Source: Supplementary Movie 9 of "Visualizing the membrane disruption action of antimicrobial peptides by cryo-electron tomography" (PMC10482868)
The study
The authors use cryo-electron tomography of E. coli minicells and high-speed atomic force microscopy (HS-AFM) of E. coli lipids to compare how two peptides act on membranes: pepD2M, a designed 14-residue peptide, and melittin, a 26-residue peptide from bee venom.

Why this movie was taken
It is the melittin part of the HS-AFM comparison. No cells are present. Polar lipid extract from E. coli was deposited as a bilayer on mica and imaged in water by tapping-mode HS-AFM at room temperature, with melittin injected to 16 µg/mL. There is no fluorescent marker: the image is surface topography, and in the usual AFM colour scale (not stated here) brighter means higher. Single panel. One frame per second; the printed clock runs from 534 s to 676 s, apparently counted from peptide addition. The recorded scan was 400 × 400 nm at 200 × 200 pixels; the view shown may be cropped and drift-corrected. Scale bar 100 nm. The frames do not label which areas are bilayer and which are mica.

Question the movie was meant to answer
Does the surface of the lipid sample change over time in the presence of melittin, and if so, where, when and how?

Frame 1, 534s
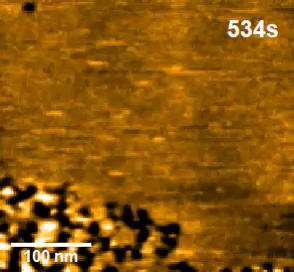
The system is a sheet of E. coli polar lipids, mostly zwitterionic phosphatidylethanolamine with anionic phosphatidylglycerol and cardiolipin, spread on mica. Its two leaflets normally form a fluid, continuous barrier, held together by packing of their acyl chains. Melittin is cationic and amphipathic. In other work it binds anionic membranes, folds into a helix lying among the headgroups, and at sufficient density opens pores or dissolves the lipid. With no cell to repair or remodel the membrane, any change here should come from peptide, lipid and support, with possible help from the scanning tip.

At 534 s, apparently after melittin was added, the sheet is already in two states. Most of it is level and unbroken, probably intact bilayer, although peptide lying within it would not be resolved. Beside it, the lipid is probably disrupted: irregular pits, roughly 15–30 nm wide and partly merged, lie between raised patches that stand above the level sheet. More pits, cut off by the view, line the sheet's near edge beyond the front of this zone, so the damage probably continues outside the field. The pits may expose mica or only thinned bilayer, and the raised material could be peptide–lipid aggregates or displaced lipid. A lone pit of about 15 nm sits far from this zone. Some gaps could predate melittin, so the test is whether the damaged border advances or new pits open.

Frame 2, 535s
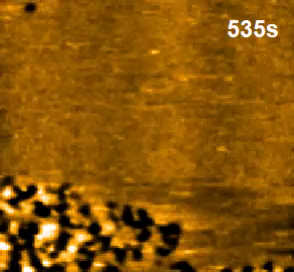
The membrane did not measurably change in this second. The damaged border stays where it was, the lone distant pit persists at about the same size, and the level sheet gains no new pit. Narrow links between neighbouring pits look slightly different, but not beyond scan-to-scan variation.

That stillness is informative. In fluid supported bilayers, a lipid can typically diffuse much farther than a pit's width in a second, and line tension tends to round or close small holes. These pits keep their irregular, branched outlines, so something probably holds their rims: melittin lining the edges and lowering their energetic cost, lipid adhering to mica, or stiff peptide–lipid material between them. The frames cannot separate these. The raised patches also largely stay put, so they are probably attached to the surface.

Brief raised streaks on the level sheet do not recur in place; they could be loosely bound material or scan-line noise, and are not evidence of insertion.

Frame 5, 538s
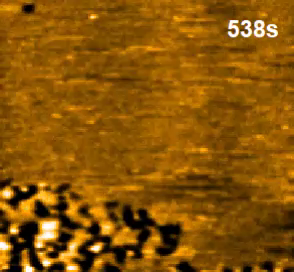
The damaged lipid is making small rearrangements inside its own borders, while the intact sheet still holds. Two neighbouring pits near the front of the damaged zone, separate at 535 s, look joined by a narrow gap at 536 s and remain so through 538 s. Deeper in the zone, a raised patch emerges between pits at 537 s and stands higher at 538 s. Lipid or peptide–lipid material is probably being shifted locally, whether by melittin loosening the thin strips between pits, by lipid flow, or by the tip pushing loose material. Both changes are close to the resolution limit, so they remain tentative.

A small raised island inside the foremost pit is clear at 536–537 s and faint by 538 s, which fits a loosely held fragment or scan variation.

The border has not advanced, the lone pit is unchanged and no new pit has opened, so over these three seconds there is no sign of damage spreading into the level bilayer.

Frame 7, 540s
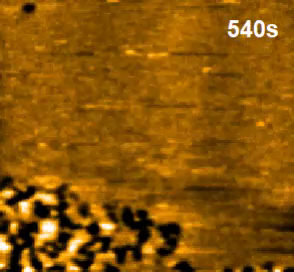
The damaged lipid keeps changing height within its own borders, without growing outward. Near the front, the thin strip between the central branched pit and the pit behind it, largely open from 534 to 537 s, stands higher at 538–539 s and sinks again at 540 s. The link to the foremost pit, open at 538 s, looks partly closed again. Both strips therefore swing both ways within seconds, close to the resolution limit, and neither counts as lasting lipid loss.

Raised material does the same: a patch deep in the zone, tall at 538 s, drops by 539 s and stays low, while another beside a front pit is higher at 539–540 s. Soft peptide–lipid material may be yielding under the tip and recovering, or being loosened and redeposited. The frames do not trace material from one patch to the other, so exchange between them is only a guess.

The lone pit persists unchanged and the level sheet opens no new hole, so these swings are not spreading into intact bilayer.

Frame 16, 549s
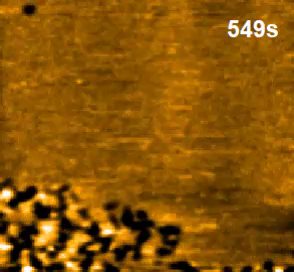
The damaged lipid holds its layout over these nine seconds, while its soft parts keep swinging in height. Where the damage meets the level sheet, a shallow pit fades at 540 s, is faint again at 542 s, then is back at its starting depth from 543 s. It was an existing pit that seemed to fill for a scan and returned, not an advance. A nearby marginal dip becomes fainter at 549 s in the same way. Lipid or peptide–lipid material could be slipping into and out of such small pits, or the tip may simply fail to reach their floor on some scans.

Deeper in the zone, the tall raised patch stands lower over its lower half from about 543 s, and a small island ringed by a pit stands out from about 544 s. Loosely packed material is probably settling in the first case and held in place in the second, with tip pushing possible for both.

The foremost pit's island shows again at 549 s, so its fading was not lasting loss. The lone pit does not grow, the level bilayer stays closed, and the border does not move.

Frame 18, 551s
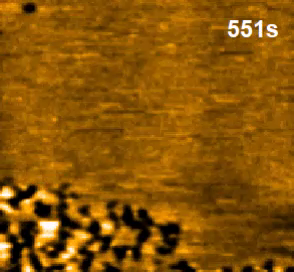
The damaged margin shows no real step forward over these two seconds. A faint dip beside an existing pit, shallow at 549 s, is darker at 550–551 s, but this only returns it to the depth it had through most of the 540s. Two shallow pits farther along the margin look slightly deeper and closer to merging, within the range they have covered since 534 s. Strips of lipid about 10 nm wide are near the resolution limit and bob up and down between scans, probably because soft material yields under the tip or is briefly displaced. Lipid loss along existing rims, where packing is already disturbed, remains plausible but is not shown.

Behind the margin, one raised patch becomes taller and broader over both seconds. Peptide–lipid material could be piling up there, the tip could be gathering it, or this could be another swing of the kind seen before. The foremost pit looks connected to its neighbour again.

The lone pit does not enlarge, and no hole opens in the level bilayer away from the damage.

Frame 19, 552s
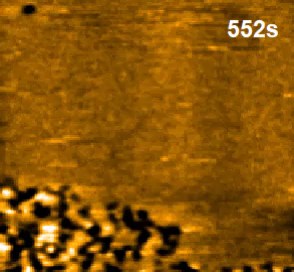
The damaged margin keeps fluctuating without net change, so the melittin-exposed lipid still shows no advance into the level bilayer. The dip that nearly joined its neighbouring pit at 551 s is shallower and separate at 552 s, and the two pits farther along the margin are again divided by a faint strip. Lipid or peptide–lipid material may be moving in and out of these thin spots, or their depth may be near the scan-to-scan limit.

Behind the margin, the tall raised patch loses its solid outline and shows a lower band across its middle, while a patch nearer the border stands higher. Loosely packed peptide–lipid material is probably settling or being shifted, possibly by the tip, though nothing shows transfer between the two patches.

The lone pit does not grow, and the level sheet opens no new hole.

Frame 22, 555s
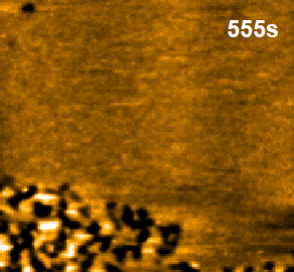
The damaged lipid keeps changing height while its border holds, so activity is still mostly confined to membrane that was already disrupted. The tall patch refills into a solid block by 554 s, then its lower half sinks at 555 s. Such repeated swings fit a loosely packed peptide–lipid aggregate, or the tip pressing and dragging it, better than steady growth. A shallow marginal pit becomes fainter at 555 s as a raised spot appears beside it; material may have moved there, but its source is not visible.

The foremost pit's link to its neighbour narrows again. Two pits behind the front are joined by an arched gap, as in most scans since 534 s, so this opening is old rather than newly lost lipid.

In the level bilayer near the lone pit, a faint dip appears at 555 s at a site that was level in every earlier scan. It could be local thinning or scan noise, and only recurrence would make it a new defect. The lone pit itself does not grow.

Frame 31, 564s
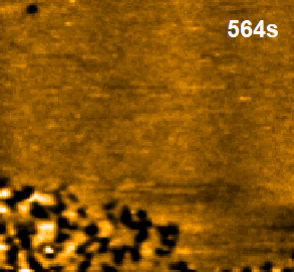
The level bilayer has acquired its first recurring weak spot. The faint dip near the lone pit, new at 555 s, comes back at the same place in seven of the next nine scans through 564 s. It is roughly 10 nm across and much shallower than the lone pit. Lipid is probably thinned there, perhaps where melittin gathers, although a packing or support defect or repeated tip contact could do the same. Its onset well away from the damage argues against damage spreading from the border.

The damaged zone goes on trading height within its outline. The tall raised patch, half sunken at 555 s, refills and by 560 s is a broader, more even block, still present at 564 s with a lower peak than at the start. Peptide–lipid material has probably spread or settled within the patch, on its own or under the tip. The raised spot beside a marginal pit falls again, so the fading of that pit at 555 s did not last. The ringed island swings in height but stays in place.

The border does not advance, and the lone pit does not enlarge.

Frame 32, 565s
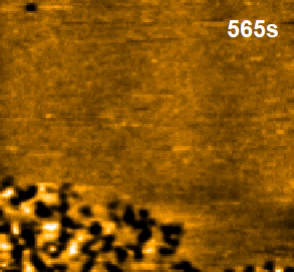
The damaged lipid again shifts its raised material within a second, while the membrane around it holds. At the border, a patch that was a solid sloping ridge at 564 s is cut by a lower groove on the side facing the level sheet. The tall patch deeper in regains a low band across its middle, and the ringed island drops while a neighbouring patch rises. Loosely packed peptide–lipid material is probably settling or being pushed by the tip, and nothing shows transfer between patches. The tall patch's evenness from 560 to 564 s was therefore not a stable end state.

One small marginal pit looks rounder and deeper, while a faint dip nearby becomes shallower, so neither loss nor filling dominates. The front pits move together by a few nanometres and keep their outlines, which fits drift rather than advancing damage. The lone pit does not grow, and the level bilayer gains no new hole.

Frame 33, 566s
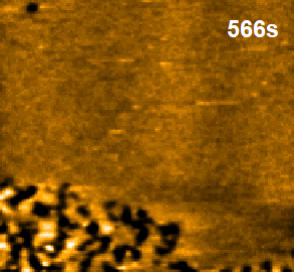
The damaged lipid keeps changing height inside its own borders, and the level bilayer still holds. In the tall patch the high point passes from its upper to its lower half, the ringed island rises again, and the patch beside a round pit behind the margin becomes higher. The border patch grooved at 565 s is lower and its groove fainter. These one-second reversals fit soft peptide–lipid material settling or being pressed by the tip, not steady build-up.

The marginal pit that looked rounder and deeper at 565 s is already shallower, so that was not lasting loss. Two pits behind the front are linked again around a small raised knob, as in most scans since 534 s, so this is no new loss of lipid. A faint dip shows near the foremost pit and needs to persist before it counts.

The front pits again shift together by a few nanometres, consistent with drift. A dark spot at the view's edge may simply have drifted in, so it is not yet a new hole. The lone pit does not clearly grow.

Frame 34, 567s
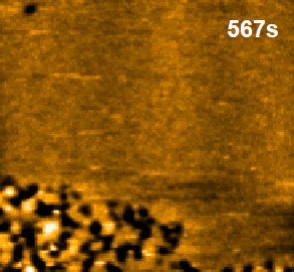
The damaged lipid again reshuffles height without spreading. The tall patch's two bands become one higher block, while the patches beside the round pit and deeper behind it sink. A small raised knob now stands where a pit behind the margin opens into the branching gap beside it, probably a peptide-lipid fragment lodged or pushed there by the tip. Nothing shows where it came from.

At the border, the gap reaching toward the level sheet becomes shallower at its outer end, while a faint dip beside it is better defined, so filling and loss still occur side by side. The two pits behind the front stay joined around their knob, a link that has come and gone since the first scan. The faint dip near the foremost pit persists without deepening, and that pit's lower lobe remains joined to it by a narrower neck.

The dark spot at the view's edge is gone as nearby pits shift toward that edge, which favours drift over a new hole. The lone pit changes outline slightly but does not clearly grow, and the level bilayer opens no new hole.

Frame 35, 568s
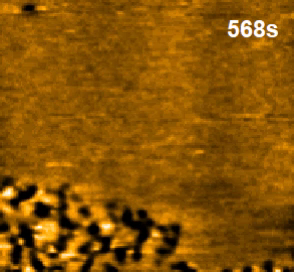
The damaged lipid partly closes one gap and reopens another, with no outward spread. The raised knob at the mouth of a pit behind the margin drops to a low bridge, leaving that pit rounder and nearly sealed off from the branching gap. The knob's material probably flattened or was pressed into the opening, by lipid flow or by the tip. That gap's outer end, shallower at 567 s, deepens again toward the level sheet, so its filling did not last.

The tall patch loses its peak and becomes a broader, lower block with streaks along the scan lines, which suggests soft peptide–lipid material yielding under the tip. The patch beside the round pit rises, without evidence of transfer.

The link between the two pits behind the front is shallower, within its usual swing, although one of them now nearly meets the central branched pit.

The lone pit looks flatter, with scan-line streaks beside it, so this is not clear resealing. The level bilayer opens no new hole.

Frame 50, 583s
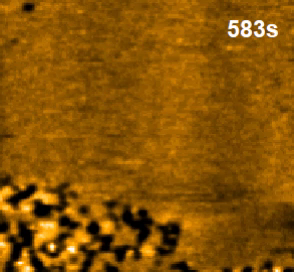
The level bilayer gains a second weak spot while the damaged lipid slowly begins to fill. Far from the damage, a dip about 10 nm across shows at 577 s and in every scan from 580 to 583 s, at a place that was level before. The dip near the lone pit is now present in nearly every scan from 573 s. Both are shallow, so local thinning is more likely than open holes; melittin gathering at packing defects could cause it, but so could the support or the tip.

In the damaged zone, total pit area is now several percent smaller than in the mid-560s, as lipid or peptide–lipid material probably moves into gaps. The branching gap's arm toward the level sheet becomes shallower where it meets the inner lobe, though it had looked similar at 573 s and then reopened. The foremost pit keeps the hooked outline it had from the start. A tall ridge near the ringed island at 573 s has subsided by 576 s.

The lone pit is compact again, so its flattening at 568 s was not resealing. A burst of scan disturbance at 578 s left no visible scar.

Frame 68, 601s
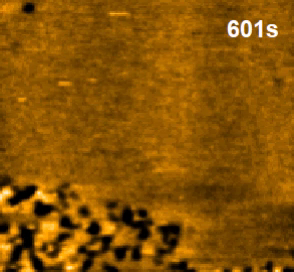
The damaged lipid is now closing its gaps more than it opens them. Over these 18 seconds total pit area falls by roughly a tenth, and wide branched gaps begin to split into more, smaller pits. The branching gap fills where its outer arm meets its inner lobe, and strips thicken between lobes of the central and foremost gaps. Lipid pulled in by line tension, or material from the raised patches, would do this; those patches are subsiding over the same period. The tip sweeping soft material could help. The scatter of the level sheet and the lone pit's size do not shrink in step, so this is not a simple change of image contrast.

The two shallow weak spots in the level bilayer persist. The one far from the damage is clearest between about 586 and 598 s, and the one near the lone pit recurs in every scan since 583 s and deepens somewhat. Fixed sites favour local thinning, perhaps where melittin gathers or at a packing or support defect. Neither becomes a clear pit.

The ringed island and its neighbouring peak swing in height, then are low by 601 s. The border does not advance.

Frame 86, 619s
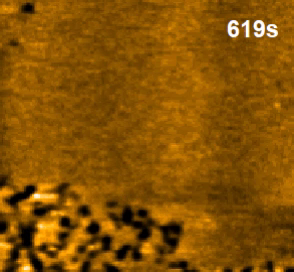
The damaged lipid goes on resealing from within, losing roughly another tenth of its pit area over these 18 seconds. A broad pit narrows stepwise to a slim slot, its neighbour loses its side arm and rounds up, and the branching arm's lower part is largely filled by 619 s. The foremost gap's lower lobe is becoming separated by a shallower neck. Inflowing lipid or redeposited peptide–lipid material would do this, and rounder pits fit line tension shortening exposed edges. The streaked ridge beside the arm suggests soft material yielding to the tip, so tip action may contribute. The border itself has not advanced.

In the level bilayer, the weak spot near the lone pit is compact, about 10 nm across and slightly deeper than around 600 s, still well short of the lone pit. Lipid is probably thinned there, with melittin perhaps gathering in a packing defect. The spot far from the damage becomes fainter, recurring only in some scans, so thinning does not commit a site to opening. The lone pit does not enlarge.

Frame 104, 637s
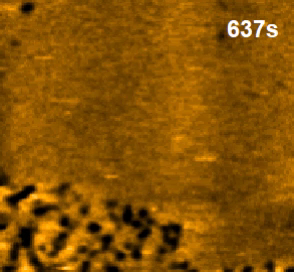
The level bilayer gains a sharp new weak spot beside the clock. The site is level through 619 s, faintly dipped at 620 s and fully formed at 621 s, about 12 nm across and deeper than the other dips, then stays at roughly that depth through 637 s. So quick an onset followed by stability fits a small patch of lipid giving way at once and then being held, perhaps by melittin at its rim or by the support. The movie cannot separate these. The dip near the lone pit fluctuates in depth without a trend, and the lone pit does not enlarge.

The damaged zone keeps filling, losing about another tenth of its pit area. Nearer the front, an arched gap divides into two pits by about 631 s and stays mostly divided, and the central branched gap breaks further into separate small pits. Lipid or peptide–lipid material is probably bridging them. One site resists the trend: small pits beside the tall patch form a slanting slot, visible from about 621 s. Raised patches spike near 625 s, then flatten, consistent with soft material settling or being spread by the tip. The border does not advance.

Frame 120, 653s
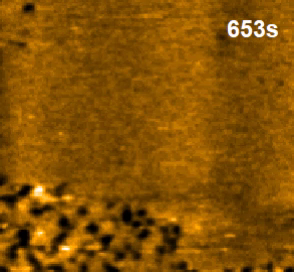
The level bilayer's weak spot near the lone pit lengthens without clearly opening. Compact and about 12 nm long at 637 s, it is drawn out to roughly 17 nm by 640–642 s and stays a shallow, slanting slit through 653 s. Thinned lipid is probably spreading along a packing or support defect, perhaps with melittin at its edges, though elongation roughly along the scan lines leaves room for tip dragging. A second small dip begins to show beside it from about 646 s. The dip beside the clock persists, and the older one on the far side of the sheet still recurs at its original site. The lone pit does not enlarge.

In the damaged zone, raised material beside the long marginal pit brightens at 640 s, subsides, then gathers into a tall knob at 653 s as the pit's middle narrows. Soft peptide–lipid material may be encroaching on the pit or being pushed there by the tip. This one site gains height while most raised patches keep subsiding and pit area keeps falling. The slanting slot near the tall patch survives, supporting lasting lipid loss there. The foremost gap keeps its place but is shallower and more broken at 653 s. The border does not advance.

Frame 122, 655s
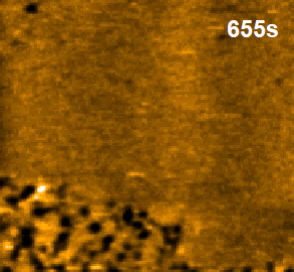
The level bilayer's weak spots persist, and another shallow dip appears among them. The slit near the lone pit looks compact at 654 s and fainter at 655 s. A change over one or two scans at this depth is within its usual variation, so it neither supports nor rules out thinned lipid along a defect. The small dip beside it is faint but present, and a new dip of about 10 nm, farther into the level sheet, shows in both scans. Lipid is probably thinning at separate sites, with melittin, support and tip all possible causes. The dips beside the clock and on the far side remain, and the lone pit does not enlarge.

In the damaged zone, the tall knob at the margin drops at 654 s while a spot about 20 nm away stands highest, then the knob is tall again at 655 s. Soft peptide–lipid material, probably anchored there, seems to yield and recover, perhaps under the tip, without filling the adjacent pit.

The foremost gap, broken at 653 s, is again a deeper, linked opening by 655 s, so its shallowing was not resealing. The border does not advance.

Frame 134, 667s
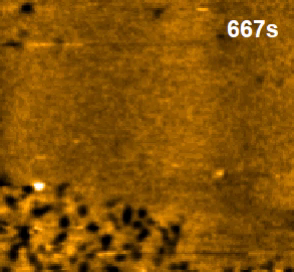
The level bilayer now changes at several separate sites away from the damage. At one, a faint dip shows at 659 s and again at 661 s; at 663 s a raised spot about 10 nm across abruptly occupies the same place and stays through 667 s. Melittin or a peptide-lipid cluster has probably settled on or swollen out of a locally disturbed patch, although adsorbed debris could look the same.

At the sheet's far edge, a dip absent through 665 s appears at 666 s and is darker and about 15 nm long at 667 s. Two scans in a row at one place make a passing streak unlikely, and lipid is probably thinning or leaving there. Near the lone pit, the slit is drawn out again by 659 s, the small dip beside it is present in nearly every scan, and the newer dip farther in persists. Another recurs on the far side, close to the older one. These stay shallow, so they suggest thinning rather than open holes.

At the margin, the tall knob keeps its place while its height fluctuates, and the pit beside it narrows and divides by 661 s, which fits soft material encroaching, perhaps helped by the tip. The border does not advance.

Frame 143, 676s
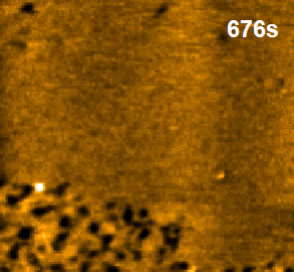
The level bilayer now probably has a new opening, well outside the damaged zone. The dip at the sheet's far edge, present in every scan since 666 s, lengthens from about 15 to 22 nm and is a slanting slit at 676 s, nearly as dark as the lone pit. The lone pit barely moves or grows, so drift alone does not explain the change. Lipid is probably being lost or deeply thinned there, perhaps as melittin crowds a packing defect and stabilises its rim, though support or tip effects remain possible. Neighbouring weak spots stay shallow.

The raised spot dims at about 670–671 and 674 s but returns in place, which favours an anchored peptide–lipid cluster over loose debris.

In the damaged lipid, filling has nearly stopped: pit area has been about level since the late 650s, at a little over half its starting value. The remaining pits are mostly small and separate, the foremost gap keeps its hook around a small island, and the tall knob persists with little change. The border has not advanced: over this recording the disrupted membrane partly closed within a fixed outline, while small new defects appeared beyond it.

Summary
Melittin binds anionic lipids and, in other work, folds among the headgroups, then opens pores or dissolves lipid. Here it faced an *E. coli* lipid sheet on mica with no cell to repair it. By 534 s the sheet was already in two states: a level region, probably intact bilayer, and a disrupted zone of branched pits and raised patches, possibly peptide–lipid aggregates. Raised material and thin strips changed height within seconds, but these swings mostly cancelled, so soft material was probably yielding to the tip and recovering. The lasting change was slow. From about 534 to 655 s the pits lost roughly 45% of their area and the tall raised area fell by over 60%, as branched gaps split into smaller, rounder pits; then filling nearly stopped. One tall knob grew at the margin after 640 s. The border never clearly advanced. Meanwhile the level bilayer gained separate small dips from 555 s onward, a raised spot at 663 s, and a dark slit from 666 s. The lone pit hardly grew.

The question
Yes, the surface changes, and where and when are fairly clear. Within the lipid already disrupted at 534 s, net change is filling and flattening (compare 534, 601, 637 and 676 s). In the level bilayer, new defects about 10 nm across appear one by one at fixed places: near the lone pit (555 s), on the far side (577 s), beside the clock (621 s), two more near 653 s, then the far-edge slit (666 s). How is unresolved. The images show height alone, so peptide, lipid and exposed mica cannot be told apart, and most dips look too shallow to call holes. With no earlier frames or peptide-free control here, neither the original damage nor the later changes can be firmly assigned to melittin.

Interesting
First, the damaged lipid relaxes even with melittin presumably still present. Line tension may be resealing it with material from the raised patches, or the tip may be sweeping aggregates into gaps. I am confident of the change, not its cause: the level sheet's scatter and the lone pit do not shrink with it, so it is not just fading contrast. CM15, a cecropin–melittin hybrid, also left voids in *E. coli* lipid that partly resealed over time (PMC10672887). Imaging at several tip forces, with an unscanned area viewed only at the end, would test this.

Second, the border stays put for 142 s beside a normally fluid bilayer. Peptide-lined rims, lipid adhesion to mica or local depletion of free melittin could pin it. Confidence is high for the stillness, low for the mechanism. Adding more melittin, washing it out or changing the support would separate these.

Third, filling inside the damage and new defects outside it run in parallel. Separate nucleation at weak sites, rather than spreading damage, fits best. Confidence is high that the dips recur at fixed sites, low for melittin's role. Longer, replicated recordings with peptide-free controls, plus labelled melittin, would test it.

